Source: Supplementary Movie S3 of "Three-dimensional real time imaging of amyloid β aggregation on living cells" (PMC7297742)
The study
The authors add amyloid β peptide (Aβ42) to cultured neuron-like cells, with a trace of quantum-dot-labelled amyloid β (QDAβ), and use live imaging to follow the peptide and the cells over time.

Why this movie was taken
It is the two-dimensional time-lapse used to view cell movement and the peptide together. Rat PC12 cells were co-incubated with 20 µM Aβ42 and 30 nM QDAβ. The caption mentions cell protrusion (left) and Aβ42 (right); this file has three panels, which appear to be transmitted light (left), QDAβ fluorescence in red (middle) and their overlay (right). Red reports the quantum-dot probe, which mixes with unlabelled Aβ42; it is not a cell stain. One frame every 10 min; 151 frames, so about 25 h if none are missing. No clock is printed. The white bar's length is not stated for the movie (20 µm in the related figure).

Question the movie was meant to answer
How do the cells' shape and movement and the red signal change over time, and is there any spatial relation between them?

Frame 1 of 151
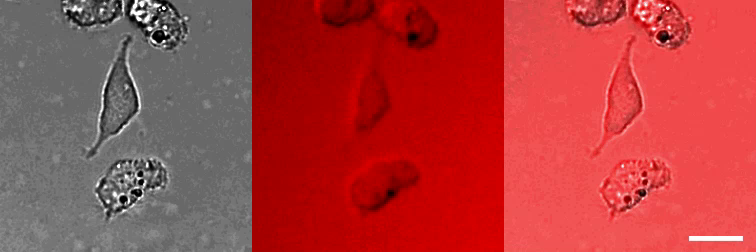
At the start, the Aβ42 system is still dispersed: the QDAβ probe fills the medium almost evenly, without bright clumps or a rim on any cell, so no large aggregates have formed or settled on membranes at this resolution. The cells appear as dim silhouettes against it, probably because their volume excludes extracellular peptide, though widefield blur and absorption by dense contents could contribute.

PC12 cells derive from a rat adrenal phaeochromocytoma and serve as neuron-like cells. Their actin and microtubules drive process extension, and their adhesions grip the dish while the cell edge probes and retracts. Here one cell is stretched into a spindle with a tapered process at each end, the lower ending in a small foot, which suggests an attached, polarised cell. Its neighbour below is compact and granular, with several dark round inclusions, possibly vacuoles or lipid droplets, and a short spike; one of the two cells above has a similar inclusion. These may mark stress, but a single frame cannot show it or blame the peptide.

In other work, Aβ42 monomers assemble into oligomers and fibrils, and membranes can promote this. The experiment asks whether QDAβ-containing aggregates gather on or near the cells, and whether protrusion and movement change as they do.

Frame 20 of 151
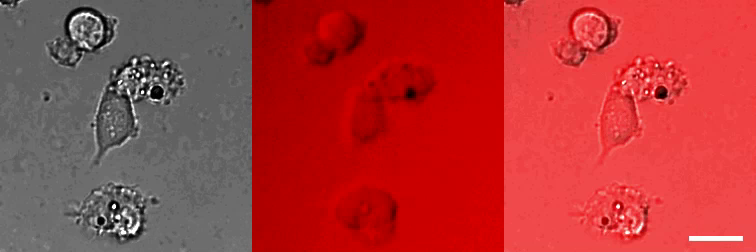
The cells remodel while the peptide is still dispersed: over about three hours QDAβ forms no resolvable clumps or rims, so these shape changes precede any visible aggregation here. Small oligomers would escape detection.

The spindle cell holds its place and both processes while its neighbours probe it. At about 100 minutes the lower cell reaches its lower process and the vacuolated cell from above reaches its upper tip. The vacuolated cell overlies the upper process at 150 minutes, then moves off within 10 minutes and leaves it intact. These brief contacts trigger no lasting retraction, which supports firm adhesion. At the end the vacuolated cell covers the upper process again, so the spindle's shorter look may be concealment rather than actomyosin contraction.

The lower cell compacts into a near-sphere, then flattens again and puts out fine spikes. Because this rounding reverses, it looks like a cycle of adhesion and cortical tension rather than death. One upper cell first grows a lobe and ends as a rounded, refractile body between two smaller ones; division, detachment and injury all remain possible. The round inclusions keep shifting inside motile cells, weakening the idea that they mark imminent death.

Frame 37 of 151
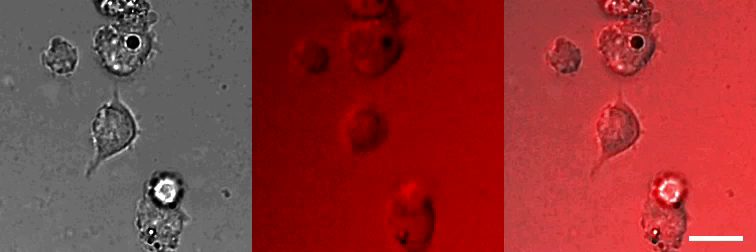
The spindle cell rounds up and respreads, possibly through mitosis, so it can still drive large cytoskeletal changes in 20 µM Aβ42. It still has both processes half an hour in, so its neighbour had only hidden the upper one. It then becomes a smooth sphere for at least 40 minutes, as mitotic cortical tension would produce (PMC7423972), with a faint fibre along the old lower process. Within the next 10 minutes a thin spread body with a long process lies beside a bright, blebbed one, which fits two daughters. But no furrow is seen, the bright body settles onto the spread one and flattens, and by the end a single outline remains. Failed division, or respreading with another body arriving, is therefore possible; the rounded lower cell breaks into lobes in the same 10 minutes, so a shared disturbance may contribute. The processes return along nearly the old axis; in dividing cells, retraction fibres guide such respreading (PMC7614879).

The vacuolated cell migrates up to the upper cluster, one of whose small bodies separates and ends as a solitary cell. The lower cell becomes a rounded body over a spread one.

QDAβ still forms no distinct clumps. The rounded lower body looks slightly brighter, but lensing could explain that. The dimmer background is no evidence of depletion, because the display is probably rescaled frame by frame.

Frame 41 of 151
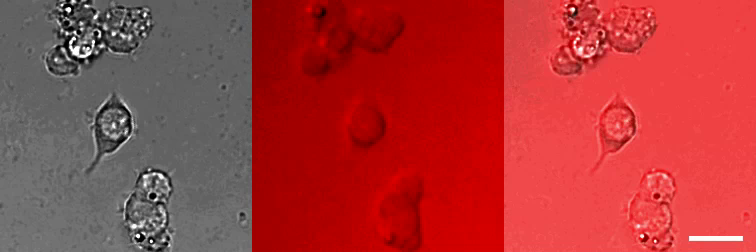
The spindle cell keeps remodelling around a fixed anchorage. Its body barely moves while its processes shorten and return at different times: the upper one nearly disappears and is back 10 minutes later, then the lower one shrinks to a stub and reappears, long, in the next frame. This points to local contraction and re-extension, probably along retained adhesions or retraction fibres, though focus can hide thin tips. The single body at this site leaves the proposed division unresolved.

The lower rounded body stays refractile for about 30 minutes, shifting around its spread partner, then loses its bright halo and flattens against it. Respreading is likely, which argues against irreversible rounding. Above, a blebbed, vacuolated body makes contact with the small solitary cell.

QDAβ remains dispersed. Its brightness over the rounded body vanishes on flattening, supporting lensing over accumulation. The background swings down and up within 10 minutes, too fast for the dispersed peptide to be used up and replaced.

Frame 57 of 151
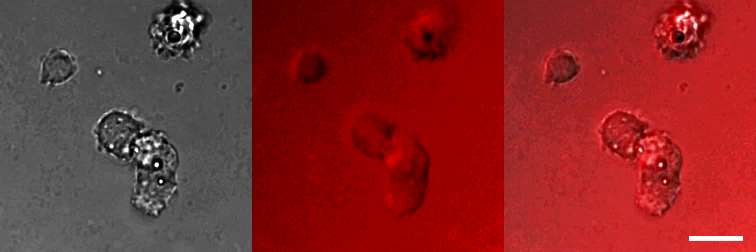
The former spindle cell loses its polarity but not its hold on the dish. Over about 80 minutes its upper process shrinks first and the lower thins and disappears, leaving a broad, granular disc fringed with short spikes. The disc is broader and rougher-edged than the earlier smooth sphere, so this looks more like symmetric spreading than mitosis or detachment. Actin probably now drives protrusion all round the edge instead of sustaining two microtubule-supported processes. The change begins as the lower pair arrives alongside, so contact could contribute, but peptide stress or spontaneous remodelling remain possible.

The pair travels and turns as a unit, so its cells probably adhere to each other. It touches the disc, separates and touches again, suggesting weak contact. Above, the small cell stays put while its neighbours withdraw. The vacuolated cell lingers at the upper edge and then comes back down as a heavily blebbed, refractile body that still carries its large dark inclusion. Such blebbing could reflect contractile, amoeba-like movement as readily as injury.

QDAβ forms no discrete clumps. Brighter patches recur over the pair's refractile parts and now the blebbed body, so lensing still fits, though early binding or uptake cannot be excluded.

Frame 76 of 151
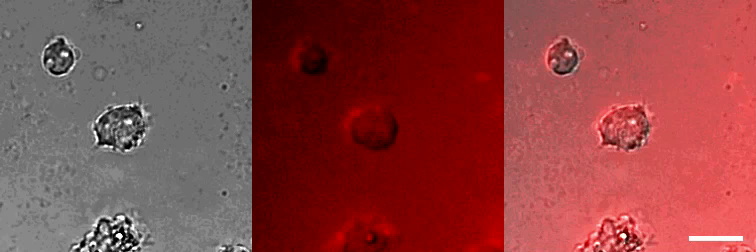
The vacuolated, blebbed cell migrates vigorously, weakening the suggestion that it is injured. Over about three hours it comes down from the top, touches the disc-shaped cell, swings toward the small cell, then returns to spread beside the disc and works round its flank. It ends at the lower edge, as the adherent pair leaves the field. It alternates between refractile, blebbed and flatter forms, probably by cycling cortical contraction with adhesion.

The disc-shaped cell stays anchored. As the migrating cell comes and goes, it elongates and puts out fine lower spikes and briefly a short process, then becomes angular with corner spikes, so it can still break symmetry but does not rebuild its spindle. The small cell also extends short spikes, then shows a bleb-like bulge, possibly early stress.

QDAβ stays mostly dispersed. Cell rims brighten mainly on the same side, favouring an optical effect, though the disc's brighter patch could be early binding. Only in the last frame does a small discrete patch stand out away from the cells, about a quarter brighter than typical background, perhaps the first visible assembly. Transmitted light shows mottled material on the dish, possibly settling aggregate, but most of it lacks matching QDAβ signal.

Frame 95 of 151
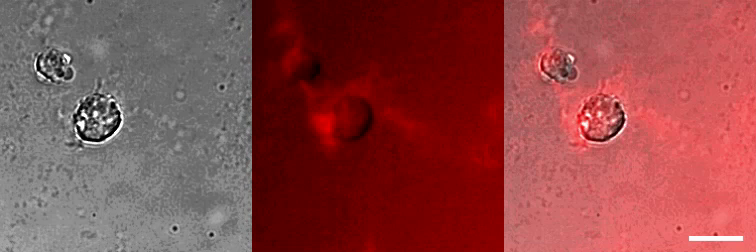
QDAβ-labelled material now gathers into resolvable patches at the surface of the anchored cell and away from it. The first appear on its lower flank within about 30 minutes, where spikes then project. They condense into a tail below the cell and later a crescent. In the last half hour the brightest mass moves from below the cell to its upper side and on to the opposite flank. These patches extend beyond the cell outline and change sides, so lensing alone no longer explains them, and the earlier brighter rim may have been early binding. Weaker patches also appear away from cells, some matching mottled material in transmitted light, so assembly is probably not confined to membranes.

The cell moves up to its small neighbour, touches or nearly touches it after about two and a half hours, then draws back. The fast passage of the mass around the cell suggests that cell rotation, cortical flow or actin-driven spikes drag soft aggregate, although drift or fresh deposition could also relocate the signal. The cell ends rounder and more refractile, while the small cell repeatedly blebs, suggesting weakened membrane–cortex attachment. Its blebbing intensifies before QDAβ patches clearly appear beside it, so visible aggregate is not an obvious trigger. The large cells at the lower edge move out of view.

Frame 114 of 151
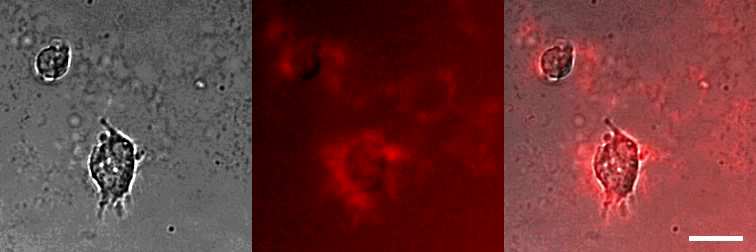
The anchored cell now releases its site and moves with a coat of QDAβ-containing aggregate. After about 90 minutes of small wandering steps, it travels roughly one diameter away from its small neighbour, mostly over the next 80 minutes. The broad labelled collar follows instead of staying at the old site, which supports attachment to the cell over drift or chance deposition.

The brightest patch lies beneath the cell, then on one flank, then higher up that side. Much of this shift occurs as the cell body slides past a patch that barely moves across the dish, so that patch may briefly be held by the substrate or surrounding matrix before it follows. Rotation or cortical flow may add to it; loss and new binding could look similar. Signal within the outline does not establish uptake, because aggregate could lie above or below the cell.

Thin side processes appear and vanish as the cell sets off. In the last hour it becomes angular, then elongates with a narrow upper process and several lower spikes, so a visible coat has not stopped actin-driven protrusion. The small cell stays put and keeps changing its blebs, with patches beside it. Fainter aggregates spread away from both cells. The background darkens relative to them, but the display is probably rescaled frame by frame, so peptide depletion cannot be judged.

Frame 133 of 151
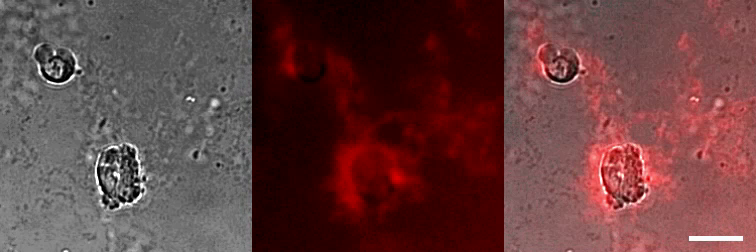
The cell regains the bipolar shape it had lost many hours earlier, so the aggregate around it has not disabled its protrusive machinery. Its upper process lengthens within 30 minutes, and the cell stays spindle-shaped for more than two further hours, with ragged spikes at the upper tip and a tapering lower end. Then the upper process collapses within 10 minutes and the lower end within the next 10. A compact, rough-edged body is left, with a small dark remnant near the former upper process. Such rapid collapse probably reflects actomyosin contraction after adhesions release, perhaps tearing off an attached tip; toxicity or an ordinary retraction cycle could be the trigger.

The QDAβ collar does not retract with the processes. Its broad crescent on one flank persists, as does a compact bright patch on the other, which slides down early and then stays there. This suggests a loose, partly self-supporting aggregate held at the cell rather than a tight membrane coat. Aggregate also builds up between the two cells and remains after the upper process withdraws.

The small cell repeatedly shows large blebs on different sides, so its cortex is still changing. QDAβ patches away from cells sharpen, consistent with continuing assembly.

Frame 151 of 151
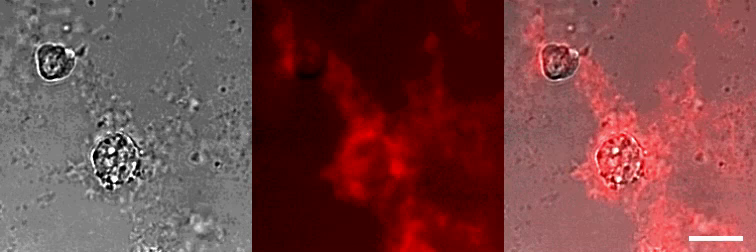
The anchored cell makes one last burst of protrusion, then stops. Within an hour it extends a forked lower process and several pointed ones. The long processes are gone about 30 minutes later; one short pointed process follows, and the cell then stays round for the remaining 70 minutes with only short surface projections. As it rounds, its body shifts nearly half a diameter toward its small neighbour, then part of the way back. Actomyosin contraction and loss of adhesion probably drive the collapse. Its interior grows coarser, with vacuole-like inclusions, which may signal injury. Earlier rounding reversed, however, and nothing here reports membrane integrity, so death is unproven.

The QDAβ collar rearranges during this collapse, unlike the last one: its lower patch disappears, its compact flank patch shifts downward, and the side facing the neighbour thickens. This suggests partial mechanical coupling to the cell. Mottled material in transmitted light matches the QDAβ signal around and between the cells, supporting real aggregate. Mottled clumps first shift about below the cell, and a large labelled mass then appears there, so it probably drifts in rather than assembling in place. The small cell keeps shifting its blebs, ending more compact with a short spike. Close association is clear; toxicity is not.

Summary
Dispersed Aβ42 slowly assembled into aggregates, and the cells interacted with them mechanically as they remodelled. For about the first 12.5 h, QDAβ formed no convincing clumps, yet the PC12 cells migrated, rounded, respread and blebbed. The spindle cell rounded and recovered both processes by about 6 h, possibly through mitosis, although only one body was then seen at its site. It lost its bipolar shape by about 8 h while staying anchored.

QDAβ patches appeared at this cell's flank from about 13 h, with weaker ones elsewhere. Between about 17 and 19 h the cell moved roughly one diameter and its labelled collar followed, probably because aggregate had bound its membrane or caught on its protrusions. It still became bipolar again from about 19 h, collapsed near 22 h, protruded once more and stayed round from just before 24 h. Meanwhile aggregate thickened around it and toward its small, repeatedly blebbing neighbour. The background darkened, but the display is probably rescaled frame by frame, so loss of dispersed peptide cannot be measured.

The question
The movie answers this partly. It shows a spatial relation clearly: QDAβ is nearly uniform at frames 1 and 37, ambiguous at a cell rim at frame 76, a patchy collar at frame 114, and a broad mass around and between the cells at frame 151. The collar's movement with the cell between frames 95 and 114 supports physical attachment. Aggregate also forms away from cells, so cells are not its only site. A companion movie without cells, at a higher 25 µM Aβ42, also shows aggregates, within about 3–5 h.

Cause remains unresolved. Shape changes and blebbing preceded visible aggregate, and the coated cell protruded again before its final rounding. With few cells, no peptide-free control of isolated cells and no viability marker, neither toxicity nor uptake can be judged. The study's DMSO comparison, a scratched monolayer, does not replace that control.

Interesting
First, the collar travels with the cell but only partly follows its retractions, and the brightest patch moves round the cell, once partly because the cell slid past it. Loose aggregate may be tethered at a few sites and moved by rotation or cortical flow. I am fairly confident of the coupling, but not its mechanism. Confocal imaging with actin and membrane markers, with and without actin or myosin inhibitors, would test it.

Second, the cell that moves and protrudes acquires a fuller collar than its stationary, blebbing neighbour. Protrusions may sweep up aggregate, or the membranes may bind Aβ42 differently. Confidence is low, with two cells. Collar signal could be measured against motility across many cells, and motility blocked before aggregates appear.

Third, the small cell blebs before visible aggregate reaches it. Soluble oligomers might weaken its membrane–cortex attachment, but imaging stress or spontaneous blebbing could do the same. Confidence in the order is moderate, in the cause low. Peptide-free, illumination and non-aggregating peptide controls, with an oligomer assay and a viability dye, would separate these.

